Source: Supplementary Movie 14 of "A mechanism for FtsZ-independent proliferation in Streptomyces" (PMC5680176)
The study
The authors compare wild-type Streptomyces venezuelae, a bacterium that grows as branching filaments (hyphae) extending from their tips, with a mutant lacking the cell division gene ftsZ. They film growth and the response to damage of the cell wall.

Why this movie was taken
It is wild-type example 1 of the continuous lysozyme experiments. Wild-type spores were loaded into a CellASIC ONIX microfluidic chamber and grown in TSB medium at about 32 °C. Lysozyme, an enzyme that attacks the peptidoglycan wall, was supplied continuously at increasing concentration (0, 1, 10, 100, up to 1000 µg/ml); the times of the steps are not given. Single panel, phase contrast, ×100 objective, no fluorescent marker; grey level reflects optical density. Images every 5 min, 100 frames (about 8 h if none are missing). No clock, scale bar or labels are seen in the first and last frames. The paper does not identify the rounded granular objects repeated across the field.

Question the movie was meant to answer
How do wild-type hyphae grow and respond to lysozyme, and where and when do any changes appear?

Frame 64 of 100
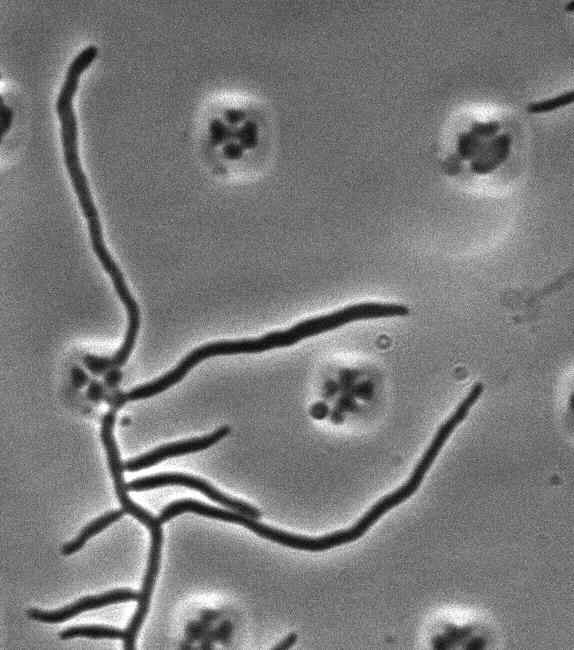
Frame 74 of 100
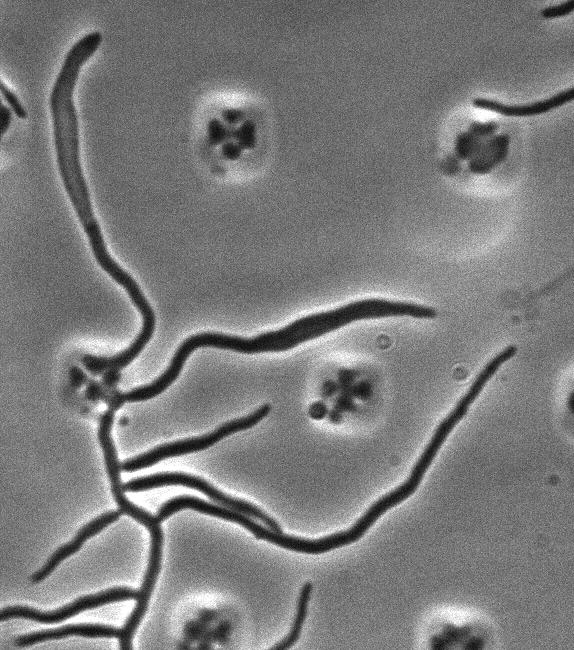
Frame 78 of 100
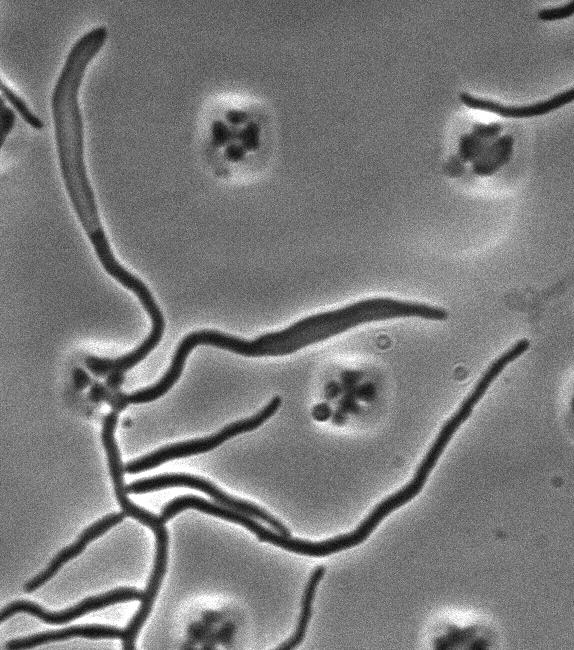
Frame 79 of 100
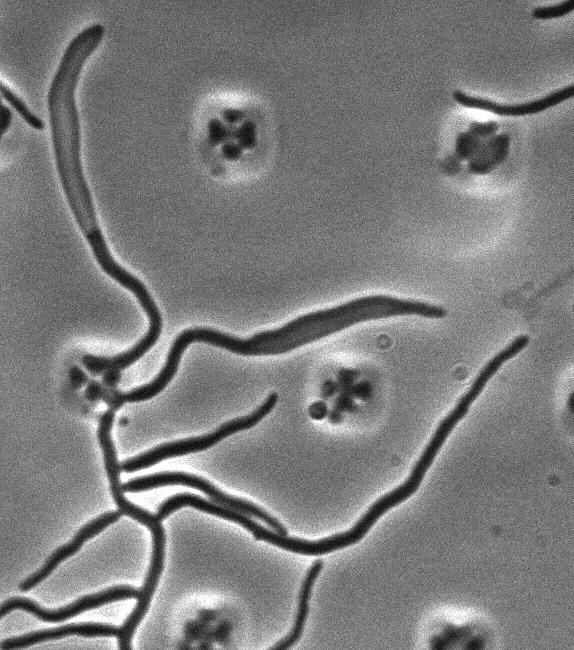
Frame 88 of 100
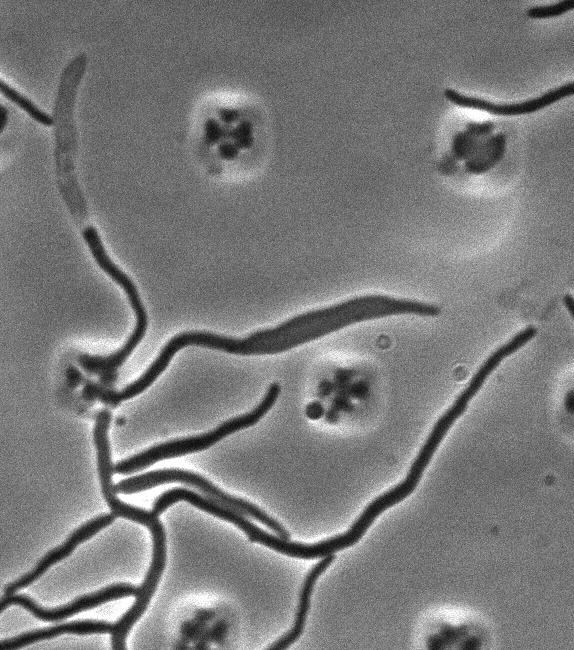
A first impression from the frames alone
Several hyphae change in the same 5-minute interval as the rupture. Seen: between frames 79 and 80 the far-side apical compartment pales, narrows and shortens. In the same interval the basal outgrowth loses its bow near the base, and its swelling and tip advance practically stop. One incoming hypha almost halts, and the oldest stem starts to look paler and wider. Inference: either the whole chamber changed (a lysozyme, medium or pressure step), or the rupture altered neighbours mechanically through the shared base. The incoming hypha favours a chamber-wide cause. A quiet pressure loss in the basal outgrowth, without visible bursting, could also explain its straightening. The rupture may therefore have been triggered from outside rather than reached through gradual failure.

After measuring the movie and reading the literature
Neighbouring filaments shrink or slow around one burst
When one filament compartment burst, two filaments sharing its base straightened and narrowed within the same five minutes, while other filaments slowed over a spread of about 25 minutes around it; the narrowing was not clearly seen at three other bursts checked.

Wild-type Streptomyces under rising lysozyme loses one apical compartment between frames 79 and 80. The first reader thought several other hyphae changed in that same interval. The cause cannot be tested here, because neither the perfusion log nor other fields of the run are available, and strict simultaneity does not hold for most of the hyphae.

The local part is solid for this event. The ruptured tip retreats 35 px. The stalk below its septum stays dark but loses its bow and narrows by 1.4 px, about ten times the scatter of other steps. The basal outgrowth from the same spore straightens, retreats, stops advancing, and its stalk narrows and pales slightly. Thus 2 of 2 stalks at the shared base contract, while hyphae elsewhere change little. Unbowing could be mechanical release; narrowing suggests pressure loss, but pressure was not measured.

The wider part is weaker. All tips that could be followed end up slow. Incoming hypha E, unconnected in view, breaks sharply at the rupture interval, from 4.6 to 0.9 px per frame. Yet fitted slow-downs of the six tips range from frame 76.7 to 81.5, and two lower branches decline smoothly. The stem starts to pale but does not widen. Falling pillar contrast and stage jumps just before hint at an intervention or focus change. A chamber-wide influence is about as likely as not, and gradual damage with local obstacles is a serious rival. Whether anything external triggered the rupture is untested; the compartment had been failing for many frames.

Three other wild-type ruptures were then measured in the same way. None shows clear narrowing near the burst, although the test recovers Movie 14. One of them, Movie 15 at 126→127, does show loss of a bow, while its other tips keep growing. The mutant Movie 16 pales as a whole at 123→124 after continued growth. So neighbour contraction is seen at 1 of 4 ruptures and must not be generalised.

Fig. 2h shows this field before and after, and the text reports lysis confined to compartments. It also describes mutant colonies that stopped growing as if turgor were lost. Fig. 3 and Supplementary Fig. 5 add no neighbour measurements. What is left as new is one measured contraction of base-sharing hyphae at one rupture: a modest, single-event finding.

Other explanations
(a) Rupture alone, through the shared base. For: strongest changes are in A stalk and B; Movie 15 shows unbowing at 126→127. Against: E and J are unconnected in view. Explains the local part; about 0.15 for everything.
(b) Gradual lysozyme damage plus separate obstacles (E at a pillar, F at the collapsed compartment, G near hypha C). For: spread of break times and gradual C, D, H. Against: E's sharp break; J has no visible obstacle. About 0.35 for the tip slowing.
(c) Stage or focus artefact. For: stage jumps one interval earlier, pillar-contrast step. Against: changes survive registration, persist, and E does not narrow. Below 0.05 as the whole story; may explain the about 0.3 px narrowing of C and D.
(d) Quiet leak of B itself. For: B paled from frame 75 and lost more grey in this step. Not separable from a leak through the base.

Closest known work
Nearest opened paper: PMC5680176 (source): same field; confined lysis in wild type; growth stop without lysis in some mutant colonies. Left as new: measured contraction of two base-sharing wild-type stalks at one rupture.
PMC4990651 (opened, passages): membrane barriers make young hyphae into compartments of differing permeability; no response of a neighbour to a burst found in those passages.
Abstracts only, not opened: PMC3869158 (some E. coli release protein yet stay phase dark), PMC8372035 (turgor and lysis in single cells), PMC12884456 (rapid fungal growth arrest after drug exposure).

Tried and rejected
Neighbour narrowing in other ruptures, change within 10–90 px of the site versus other intervals: Movie 14 −1.49 (null mean −0.05, SD 0.52); Movie 15 −0.01 (+0.33, 0.38) and −0.19 (+0.11, 0.28); Movie 27 −0.10 (+0.08, 0.20). This bin mixes the burst hypha and its neighbours, so it is coarse. At 90–170 px Movie 15 gave −0.79 (−0.40, 0.34) and −0.67 (+0.31, 0.21), and its second event −0.37 (−0.06, 0.14) further out; these bins mix unrelated hyphae and are not used as support. Movie 14 gave +0.60 (0.15, 0.30) at 90–170 px. Movie 27's branch paled gradually over about frames 123–131. In Movie 15 the hand-drawn subapical window fell only 7.9→7.6 px with depth +6, and the parent window was already narrowing before the burst.
J and G fits did not fall on the rupture interval, which lowers the chamber-wide claim.
Inter-pillar distance showed no pressure step. Landmark lengths were unstable (B stalk 144–154 px). A tracker stall in Movie 16 at frames 101–104 is contradicted by overlays. Pooled tip speeds in Movies 15, 16 and 27 come from that same weak tracker. F before frame 80 and H after 82 could not be tracked by kymograph. Earlier slowing of A, B, C around frames 43–55 was not assigned to a lysozyme step.

